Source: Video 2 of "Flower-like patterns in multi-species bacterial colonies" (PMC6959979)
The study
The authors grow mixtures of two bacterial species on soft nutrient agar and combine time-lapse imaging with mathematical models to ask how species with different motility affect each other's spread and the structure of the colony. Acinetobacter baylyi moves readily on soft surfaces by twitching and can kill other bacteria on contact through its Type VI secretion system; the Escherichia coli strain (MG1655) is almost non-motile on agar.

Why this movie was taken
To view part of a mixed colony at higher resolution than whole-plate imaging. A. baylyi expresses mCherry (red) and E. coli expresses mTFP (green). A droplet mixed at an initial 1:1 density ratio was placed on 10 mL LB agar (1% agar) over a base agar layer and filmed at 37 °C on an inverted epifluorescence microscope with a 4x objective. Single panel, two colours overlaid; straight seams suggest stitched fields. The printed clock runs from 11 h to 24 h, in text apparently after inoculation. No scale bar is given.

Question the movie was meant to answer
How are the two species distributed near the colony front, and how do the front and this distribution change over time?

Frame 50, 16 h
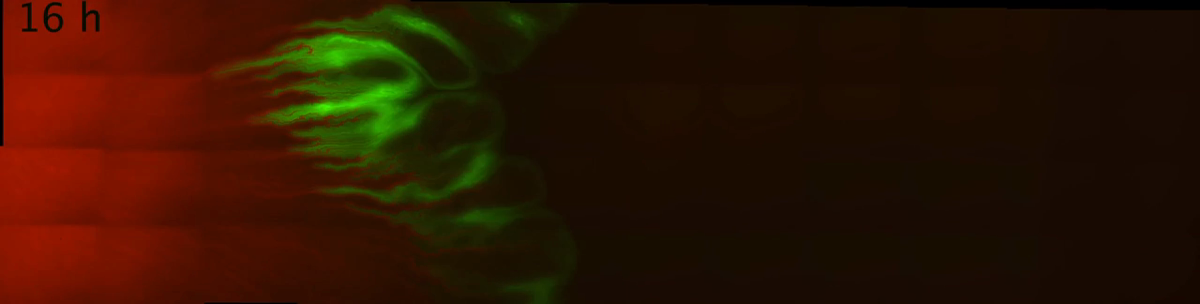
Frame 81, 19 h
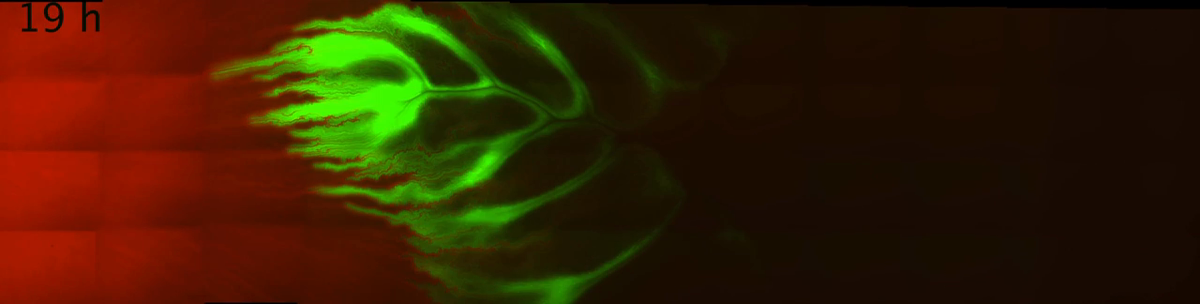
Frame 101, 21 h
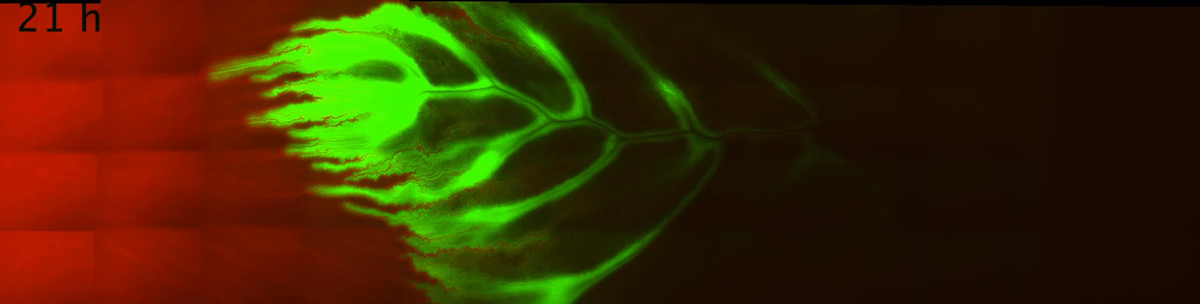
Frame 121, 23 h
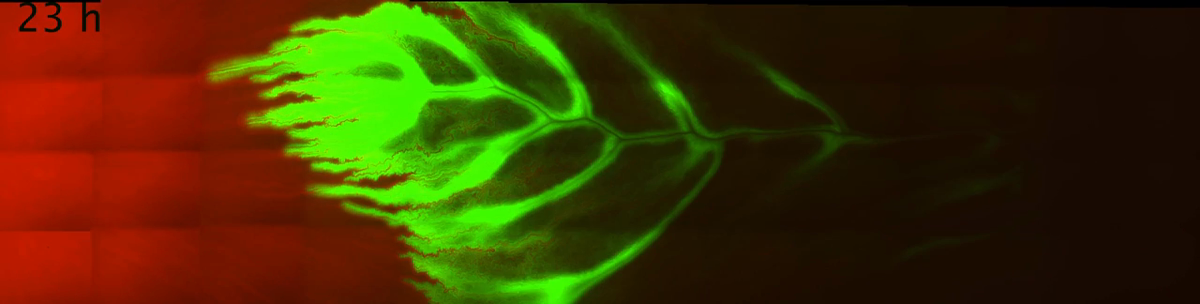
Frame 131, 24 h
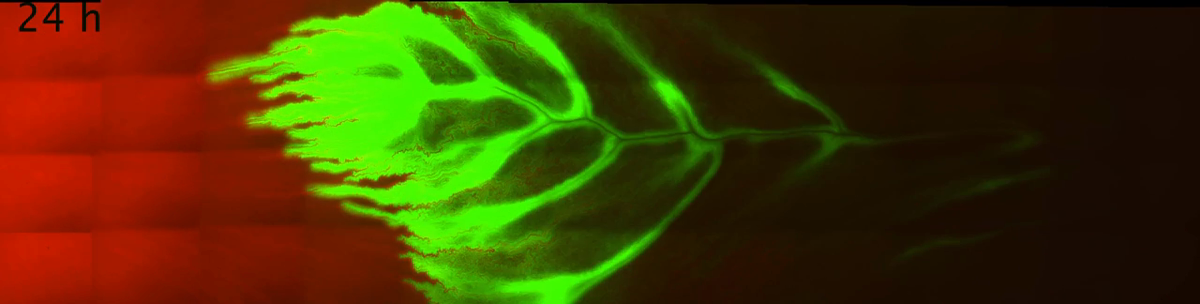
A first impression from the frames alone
Side branches form at a roughly steady time interval, so their spacing widens outward. Seen: successive junctions along the seam lie progressively farther apart, about twofold wider far out than near the stalled patch, and appear roughly every 1.5-2 h. Inference: cleft formation could be paced by time, for example by how long E. coli takes to pile up at the edge before a lobe breaks past it, with spacing set by front speed. The alternative is geometric coarsening, in which lobes widen as neighbours are cut off. A timed build-up and breakthrough would be a distinct way to make periodic structure in a mixed colony. There are only about five junctions, hourly images and one seam.

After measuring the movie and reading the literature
Side-branch spacing widens, but no branching clock shown
In this mixed bacterial colony, bright side branches join a central seam farther and farther apart when each side of the seam is counted alone, but all seven branches that could be timed lay on ground the colony edge had passed before they joined, and a second colony shows no fixed time between joins.

Behind a stalled, E. coli-rich patch, two lobes of the colony close on each other and leave a bright seam with side branches, like a fish skeleton. The first reader saw the junctions spread apart outward and proposed that clefts are paced by time.

What could not be shown comes first. The movie holds only 14 hourly images, one seam and nine hand-picked junctions. No condition was varied, the birth of several clefts lies outside the field, and I did not measure branch contrast before merger. Cause is therefore inferred.

The widening is real on each flank: upper junctions are 90, 105, 153 and 157 px apart, lower ones 70, 101 and 118 px. Intervals on one flank are fairly even, 1.4-2.1 h above and 0.9-1.4 h below, better than random mergers. With both flanks pooled, as along the actual seam, eight intervals run from 0.2 to 1.5 h and spacing is irregular. The 'steady 1.5-2 h' depends on which junctions are counted.

The proposed cause, pile-up and breakthrough at the junction, does not fit the order of events. For 7 of 7 branches tested, the front had passed the outer part of the branch before it joined the seam, by 3.1-4.7 h in six and 1.3 h in one; several notches are seen at the free edge beforehand. The junctions look like mergers of older clefts. The source paper says so: the front folds again and previous branches merge inside the new fold, with one of these junctions circled in Fig. 2b.

Video 6, with finer time sampling, has a similar seam below an E. coli spot. Before its tip stalls, intervals lengthen on both flanks, from 1.5 to about 3 h and from 1.2 to about 5 h, at a tip speed of about 7-9 px/h. This speaks against a fixed interval, but with few joins. Spacing widens monotonically on the right flank only, and a weak extra ridge, if counted, makes that flank more even.

In the main movie the tip sped up from 43 to 112 px/h on the upper flank. The free front was steady at row 250 until 17 h but read faster afterwards, so lobe closing angle and front speed both remain possible drivers.

The best account is sequential capture of earlier clefts, as the published friction instability and models already imply; PMC4690605 describes fronts closing behind an obstacle. What is left as new is the spacing and interval numbers for one seam. Imaging every 5-10 min over several seams, following each cleft from birth to merger, would decide.

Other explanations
1. Timed build-up and breakthrough at the cusp (about 10%). For: per-flank CV about 0.2 and better than a random null on 2 of 2 flanks in the main movie; the short lower H spur; the more even right-flank series in Video 6 if the weak ridge counts. Against: 6 of 7 branches predate joins by 3 h or more; pooled intervals 0.2-1.5 h; unequal intervals on 2 of 2 flanks of Video 6 without the weak ridge. A clock on cleft birth at the free front is untested: the earliest parts of several branches lie outside the field.

2. Geometric coarsening, in which only widely spaced clefts reach the seam. Not separable here from the best explanation; may be part of it. For: the published interface model gives repeated merging with no growth and no timer. Against as a whole-colony rule: Video 1 notch spacing stayed about 42-48 px from 10.3 to 14.8 h while radius grew from 92 to about 130 px.

3. Front speed sets spacing. For: the front along x also speeds up, row 20 from 40 to 65 px/h and row 250 to 62-81 px/h after 17 h. Against: tip speed rises more (about 2.6-fold) and right-flank spacing in Video 6 widens without speed-up. Undecided in the main movie.

4. Artefact or chance for the per-flank regularity (about 10%): hourly images, post hoc grouping, dim hook I. Saturation is confined to under 2% of pixels.

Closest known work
PMC6959979 (opened, source; nearest): same junctions described as merging of earlier branches after refolding, with two models reproducing merging; no spacing or interval measured. Left as new: only the per-flank spacing and interval numbers.
PMC4690605 (passages opened): phage T7 front meeting behind an obstacle; the kink is explained by a constant-speed front and geometry. Same: two fronts closing behind a blocked region. Differs: no side branches, no friction, and the kink heals.
PMC4758065 (abstract opening only): chemotactic colony model; different mechanism.
PMC9426452 (abstract opening only): rhythmic colony rings; periodic but not branch mergers.

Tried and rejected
Pooling both flanks: irregular, no clock. Averaging opposite junctions into pairs, to imitate the reader's five: 1.8, 1.1, 1.1, 1.15, 1.55 h, CV 0.24, null P=0.005, which favours regularity, but the pairing is arbitrary. Red channel as a front marker: too noisy beyond x about 600. Video 1 notch counts after 15 h: segmentation jumped and missed part of the edge. Videos 4 and 5: viewed, not timed. Video 7: opened, not analysed. My first draft left out the 1.3 h lead of the lower H branch, the late rise at row 250 and the non-monotonic Video 6 left flank; they are now included.

